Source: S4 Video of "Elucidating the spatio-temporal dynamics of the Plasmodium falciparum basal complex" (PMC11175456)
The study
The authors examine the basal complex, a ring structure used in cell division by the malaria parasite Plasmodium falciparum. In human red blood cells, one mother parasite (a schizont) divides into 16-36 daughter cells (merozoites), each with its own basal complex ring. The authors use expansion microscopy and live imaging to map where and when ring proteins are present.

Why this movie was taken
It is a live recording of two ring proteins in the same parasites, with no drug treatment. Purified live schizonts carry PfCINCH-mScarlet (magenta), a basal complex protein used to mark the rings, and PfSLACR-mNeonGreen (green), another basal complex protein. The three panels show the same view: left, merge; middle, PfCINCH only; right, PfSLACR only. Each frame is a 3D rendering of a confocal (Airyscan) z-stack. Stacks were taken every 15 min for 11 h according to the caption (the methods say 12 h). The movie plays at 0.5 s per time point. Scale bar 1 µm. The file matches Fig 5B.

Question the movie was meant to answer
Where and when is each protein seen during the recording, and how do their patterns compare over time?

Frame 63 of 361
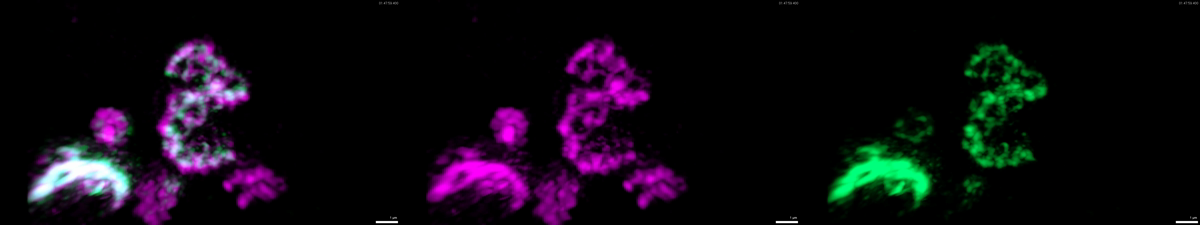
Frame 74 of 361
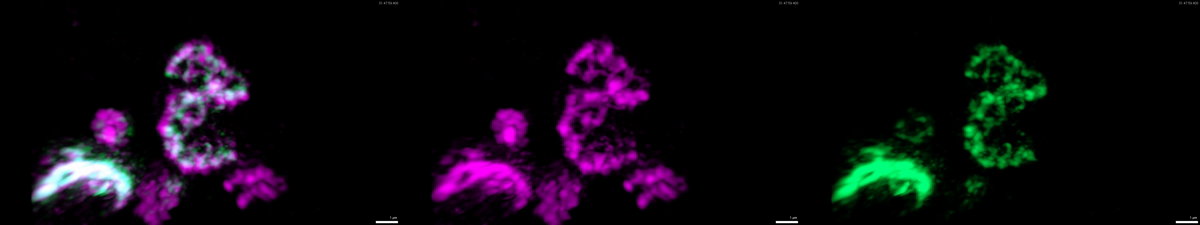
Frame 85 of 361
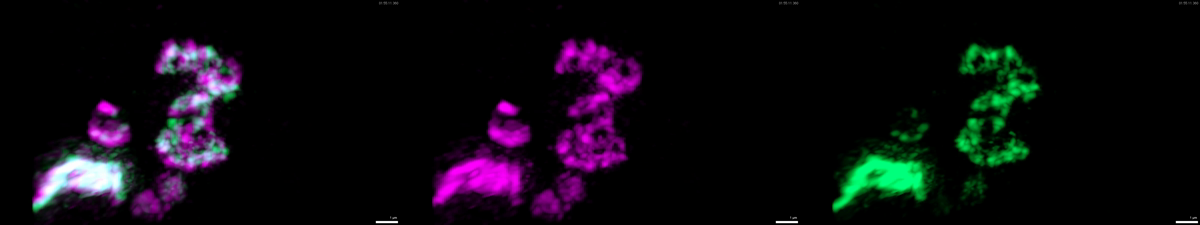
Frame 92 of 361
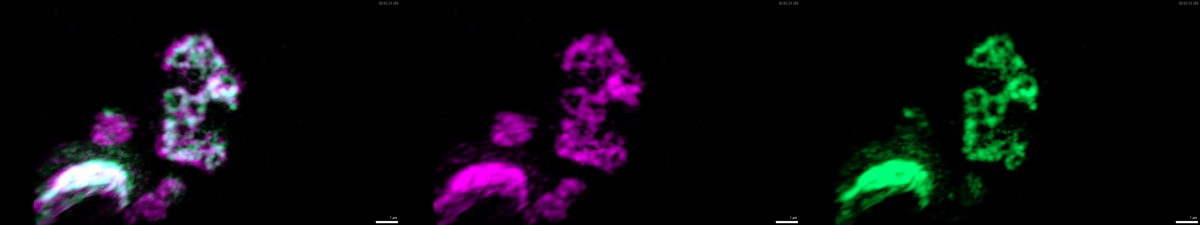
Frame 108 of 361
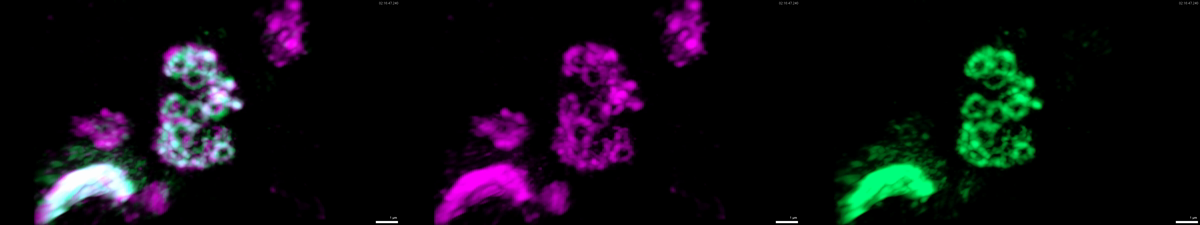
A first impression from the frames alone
A granular PfSLACR pool with little PfCINCH surrounds the rings late in segmentation. Seen: a wide, granular PfSLACR zone lies outside the double-marked ring arrays, with no matching PfCINCH even though PfCINCH is equally bright on the rings. In the central schizont it appears only once ring loading has levelled off, then strengthens while the rings do not, which argues against out-of-focus ring light. Inference: PfSLACR may have a second late location, such as merozoite bodies or pellicle, apical ends, or the vacuole. The background describes PfSLACR only as a ring protein.

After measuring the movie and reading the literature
Faint green haze around contracting malaria division rings
In the two malaria parasites followed in this movie, a weak grainy PfSLACR signal, much weaker for the partner protein PfCINCH, appears outside the division rings late in division; what causes it is untested, and a weaker haze is also seen with the sister protein PfMyoJ.

As a schizont divides, each merozoite carries a ring at its inner end. During contraction the rings gather centrally and merozoite bodies radiate outward. The reported halo lies where those bodies should be.

First, what is missing. No untagged or free-mNeonGreen control, raw stack or merozoite marker accompanies this line, so the cause is untested.

The observation holds in 2 of 2 schizonts. In the central one, PfSLACR 0.4-0.65 um outside the rings is near zero at frames 125-147, rises from about frame 186 and reaches 26-38 of 255 at frames 294-350; PfCINCH is mostly 2-8. The neighbour does the same earlier. The green outline keeps schizont size, 5.3-6 um, while the PfCINCH outline shrinks. Early gaps between rings are almost dark, so the signal seems to rise as well as being uncovered.

One argument of the first reader fails: ring green looks level because 9-27% of its pixels are clipped. Better evidence against blur is PfCINCH, whose heavily clipped rings in the neighbour have a much weaker halo. In S2 ring PfSLACR falls about 39% to frame 183 while the haze falls about 10%, and the haze is flat with distance, whereas in the PfCINCH-mNeonGreen movie the green fringe falls off.

Other measurements cut against a special PfSLACR pool. Close to the rings S2 is no brighter than PfCINCH-mNeonGreen in S5. PfMyoJ has a weak haze in 2 of 2 movies, and in S1 it fades with the rings (r = 0.96); S2 also correlates overall (r = 0.73). Autofluorescence, blur and tag background stay open.

The paper displays the haze but, in the text I read, does not describe it. It is visible in Fig 5B, S4B and faintly S4A, and over merozoites in Fig 4E,F. Antibody images with unrelated tags also show weak peripheral grains (Fig 3B; S2A), though PfCINCH-Myc has some too. The text discusses streams, agglomerates and residual body. Figs 1 and 2 were not opened.

My commitment: the haze is real in this movie. The likeliest cause, about 50% and inferred, is a dilute tagged-protein pool in merozoite bodies becoming visible around contraction onset. A defined second site is not shown: averaged images have no stable shell or spots. Raw stacks from an untagged line imaged in parallel would decide most of it. Side note: embedded stamps step 7.2 min, matching the Fig 5B clock better than the captioned 15 min.

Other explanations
1. Green autofluorescence or general background, about 22%. FOR: haze shared by PfMyoJ-mNeonGreen; no untagged control. AGAINST: nearly dark early gaps in the same S4 schizont; weak and falling with distance in S5, though PfCINCH may have been shown at lower gain.
2. Out-of-focus ring light or Airyscan processing, about 20%. FOR: S1 r = 0.96 and S2 r = 0.73 with ring brightness; S4 green rings are clipped, hiding any further rise; S5 has a near-ring green fringe equal to that of S2; grains resemble processed photon noise (inference). AGAINST: weaker PfCINCH halo around heavily clipped PfCINCH rings; fixed outer limit at schizont size; in S2 about 39% ring loss with about 10% halo loss to frame 183.
3. A defined second site (pellicle, apical end or vacuole), about 8%. FOR: peripheral grains in S2A and Fig 3B. AGAINST: no stable shell or apical spots in time-averaged images. No organelle marker exists in this movie.

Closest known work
PMC11175456 (source; the only paper opened): same lines and movie. Same: haze visible in its images. Differs: text reports extra-ring PfSLACR as streams, agglomerates and residual body, not a peripheral haze. What is left as new is only the measured time course and geometry of the haze.
Seen as search listings, not opened: PMC6522492 (PfCINCH as essential basal-complex protein), PMC10317984 (PfPPP8), PMC4760376 (pellicle formation, another basal-complex protein), PMC5477499 and PMC9360017 (Toxoplasma MyoJ/centrin 2 and basal-complex proteome). Their openings mention no PfSLACR halo, but full texts were not read, so absence in print is not proven.

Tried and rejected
Ring plateau as evidence against blur: rejected, green rings are clipped.
Simple uncovering of a pre-existing pool: not favoured, early gaps nearly dark, but the hidden black level could mask a weak pool.
PfSLACR-specific halo: rejected, also weak in 2 of 2 PfMyoJ movies.
Halo independent of ring signal: only partly upheld in S2 (r = 0.73), against in S1 (r = 0.96) and also correlated in S3 (r = 0.72 over 18 points).
Uniformly large S4/S5 difference: narrowed; 2.5-6 fold near rings with the wider mask, and S2 equals S5 there.
Apical or shell pattern: not seen in averaged images; grains were not tracked.
S3 band measurements in a check were cut off in the output and are not used beyond the first line.

